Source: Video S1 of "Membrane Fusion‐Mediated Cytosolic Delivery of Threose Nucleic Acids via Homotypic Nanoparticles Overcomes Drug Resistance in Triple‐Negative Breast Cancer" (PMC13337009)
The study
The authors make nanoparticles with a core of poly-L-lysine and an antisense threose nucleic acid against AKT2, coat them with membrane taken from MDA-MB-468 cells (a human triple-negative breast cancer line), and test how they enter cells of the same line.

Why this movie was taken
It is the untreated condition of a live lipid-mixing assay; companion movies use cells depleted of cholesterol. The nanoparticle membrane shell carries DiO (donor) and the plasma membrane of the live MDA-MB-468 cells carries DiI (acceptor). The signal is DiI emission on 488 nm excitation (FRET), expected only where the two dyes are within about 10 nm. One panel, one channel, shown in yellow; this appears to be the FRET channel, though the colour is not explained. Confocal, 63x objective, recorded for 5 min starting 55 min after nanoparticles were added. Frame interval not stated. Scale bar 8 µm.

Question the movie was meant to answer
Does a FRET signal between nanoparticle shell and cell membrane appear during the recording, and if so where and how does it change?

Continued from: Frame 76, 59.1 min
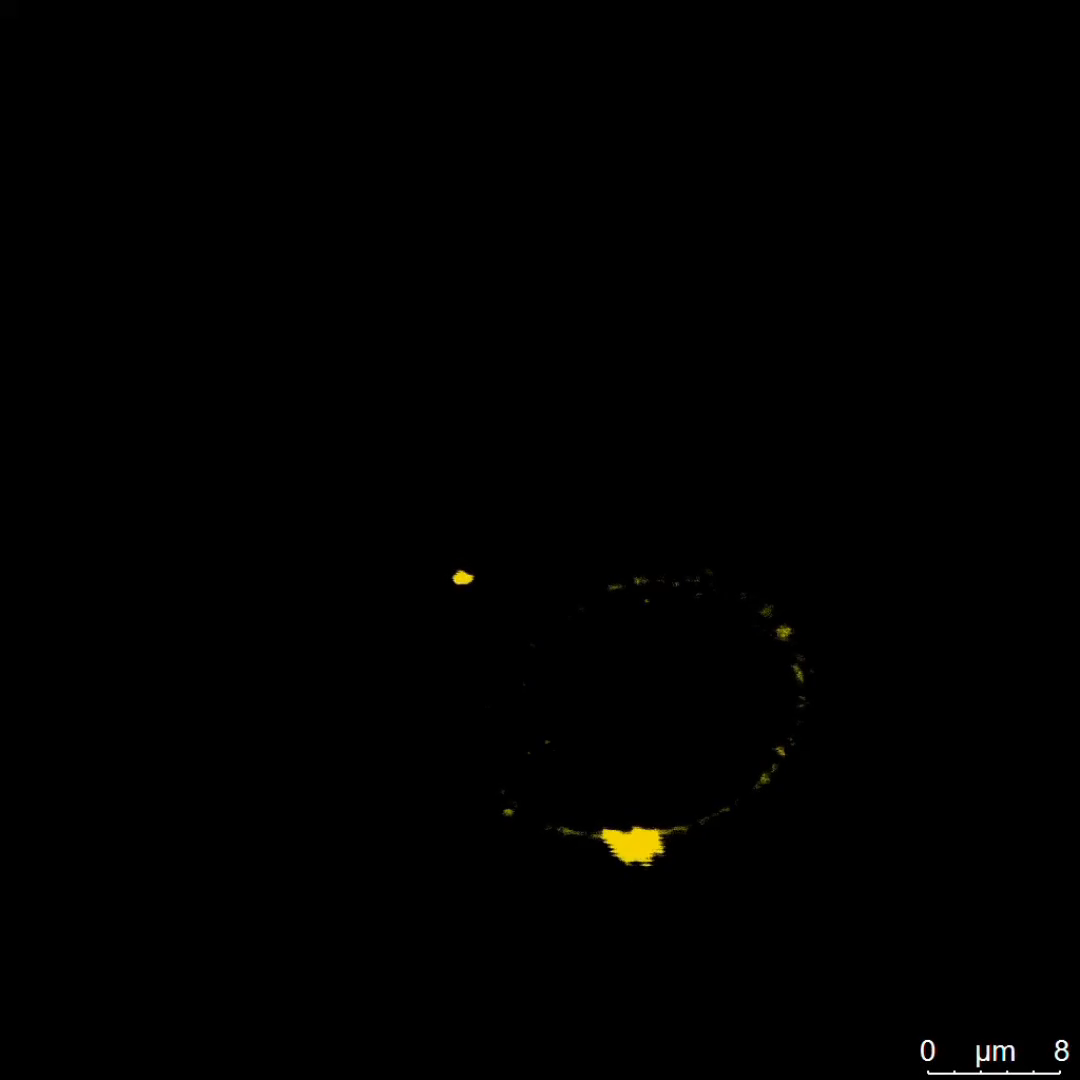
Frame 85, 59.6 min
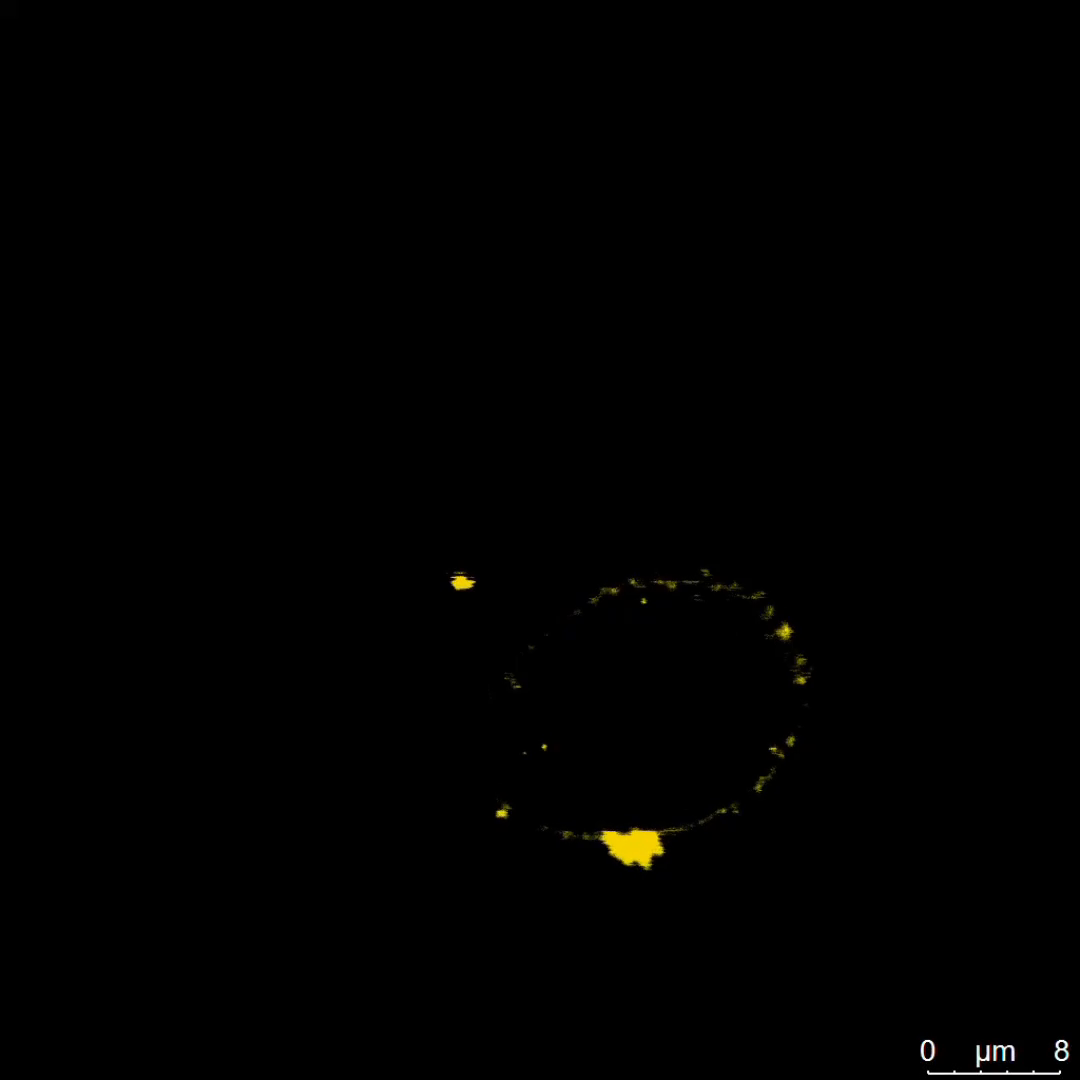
The MDA-MB-468 cell is extending DiO-DiI contact to the membrane facing the distant site, which had stayed sparse until now, and the FRET along the whole outline more than doubles. Over the first 12 s or so, signal lengthens along the shoulder of the cell there and two small spots appear farther round the same side. The membrane opposite the patch then fills into a longer broken line. These gains lie more than 8 µm from the patch with weak or dark membrane between, again favouring local mixing by separate particles. In the companion recording DiO along the outline at least doubles over this interval, while DiI rises by only about 15% overall and 25% on this side. Arriving shell lipid is therefore likelier than focus tilt to drive most of the gain.

On the opposite flank, mixing sites remain discrete, so mixed lipid has not evened out across the plasma membrane. The line beside the patch is now nearly continuous for 4–5 µm, while the patch itself barely changes. The first satellite recovers, so its earlier dimming was not lasting dye loss.

Two compact specks inside the outline persist and brighten. They are now better candidates for early endosomes, but membrane folds would look the same.

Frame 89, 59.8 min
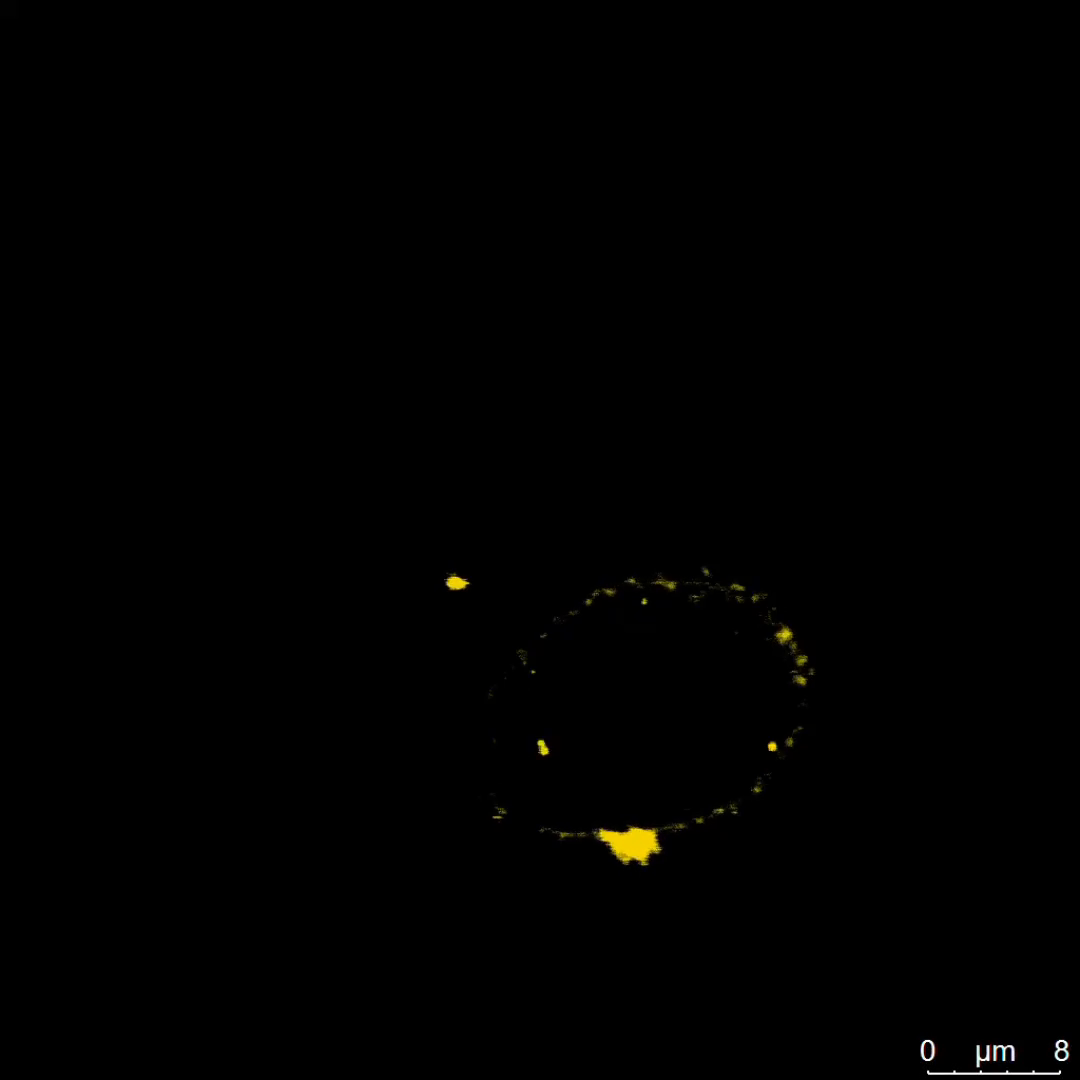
The MDA-MB-468 cell now shows strong DiO-DiI contact at two compact sites inside its outline, the best sign so far that mixed lipid may be entering. About 3 µm from the nearest edge, one of the interior specks grows within about 12 s into a bright double spot nearly 1 µm long. On the opposite flank, a streaky signal near the membrane gives way to a 0.5 µm spot about 1 µm inside it. The companion recording finds both DiO and DiI at these two sites, as expected if endosomes carry shell lipid and DiI-labelled plasma membrane together. At the deeper site both dyes more than double at once, which vesicles moving into focus would also produce. At the spot near the membrane DiO doubles while DiI hardly changes, which fits arriving shell lipid better. Particles on an infolded membrane remain possible.

The surface stays patchy, with no general gain, so a uniform increase in brightness is unlikely. The first satellite dims again, much as it has before. The patch shifts about 0.2 µm and the distant site about 0.35 µm, probably drift of two separate cells. The patch keeps most of its lipid, though its area falls by about a tenth.

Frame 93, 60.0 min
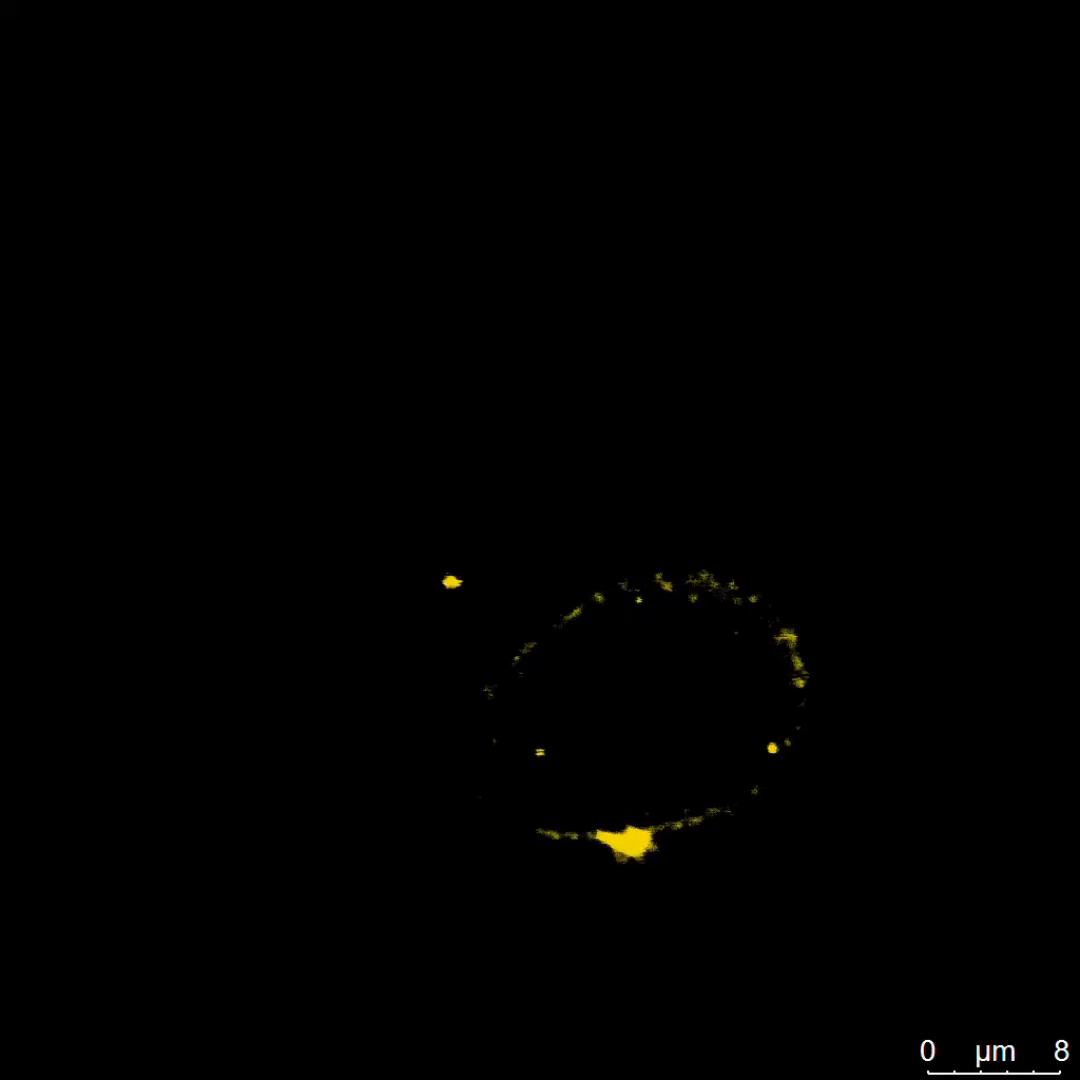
The MDA-MB-468 cell keeps one strong DiO-DiI site about 1 µm inside its edge, while the other interior site loses most of its FRET. The persistent spot stays compact and grows slightly. It does not share the roughly 0.25 µm drift of the patch and distant site, weakly favouring a separately moving endosome. The double spot shrinks to two short streaks, but the companion recording shows DiO there still bright while DiI falls by more than half. The vesicle therefore did not simply leave the focal plane: its two dyes probably separated, or DiI was lost.

Plasma membrane beside the patch brightens into beaded lines on both sides, and short stretches facing the distant site strengthen, while other points fade and the first satellite disappears. The patch's outer lobes dim as its inner face stays intense, and its DiO signal falls by about a fifth in the companion. Lipid may be passing from the patch into the membrane, but bleaching of DiO or a small focus change would look similar.

Over five minutes, FRET became widespread but stayed patchy. That supports lipid mixing at the cell surface, possibly with some uptake, but does not show full fusion or core release.

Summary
Nanoparticles wrapped in MDA-MB-468 membrane meet a cell of the same line. DiO in the shell excites DiI in the plasma membrane only when the two lie within about 10 nm, as when bilayers merge and lipids mix. At 55.0 min, one saturated patch about 4 µm wide already signals, probably a particle cluster or a bleb. From about 55.5 to 57 min, small separate sites strengthen, one of them almost 20 µm away. From about 57.5 min, weak spots trace a rounded cell, placing the patch on its outer face and the distant site outside it, at the edge of a DiI-poor neighbour. By 59.6 min most of the outline carries broken signal, and by 60.0 min beaded lines flank the patch while its outer lobes dim. The companion two-dye recording of this cell, covering about the last two minutes, shows DiO building up along an outline that already carried DiI. Compact interior spots with both dyes are bright at 59.8 min, possibly endosomes, and the first satellite is no longer visible at 60.0 min. Many particles probably mixed lipid locally, their dye spreading only short distances.

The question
Partly. FRET is already present at 55.0 min, but new signal clearly appears during the recording. It starts as isolated sites (56.3 min), becomes a dotted cell outline (58.4 min), and grows longer and stronger along much of the edge (59.6 and 60.0 min), without becoming even. The patch stays intense, with late loss at its outer lobes. The location supports mixing at the cell surface. Focus drift alone is unlikely to explain the late rise, because DiO gains far more than DiI, though DiI on the outline also doubles. Cholesterol-depleted cells with DiI-bright membranes give almost no signal in this channel, at most about 7% of the display range, which argues against direct DiI excitation and fits a need for cholesterol. That is one field, at a different zoom and with unstated settings. The movie does not establish full fusion: hemifusion, tight docking or dye transfer could contribute, and core release is not shown.

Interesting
First, mixed lipid stays patchy for minutes, although free dye would spread within seconds to minutes. Membrane barriers, hemifusion or docked particles could hold it. I am fairly sure of the patchiness, unsure of the cause. Photobleaching recovery at single sites, plus a labelled core, would separate these.

Second, sites around the cell strengthen within about two minutes, nearly an hour after particles were added. In the companion recording the DiI-poor neighbour gains DiO at its edge and in internal spots at the same time, so a change in supply or focal depth across the field is likelier than this one cell becoming permissive. My confidence is moderate. Time-lapse stacks from particle addition, with DiO and DiI channels and a DiI-only control, would decide.

Third, interior spots with both dyes appear late, one about 1 µm inside the edge, suggesting that endocytosis carries mixed membrane inward alongside surface mixing. One then loses FRET while its DiO stays bright, so its dyes separated or DiI was lost. Confidence in uptake is moderate, since folds look alike in one plane. Early-endosome labelling (EEA1 or Rab5), z-stacks and dynamin inhibition would test it.

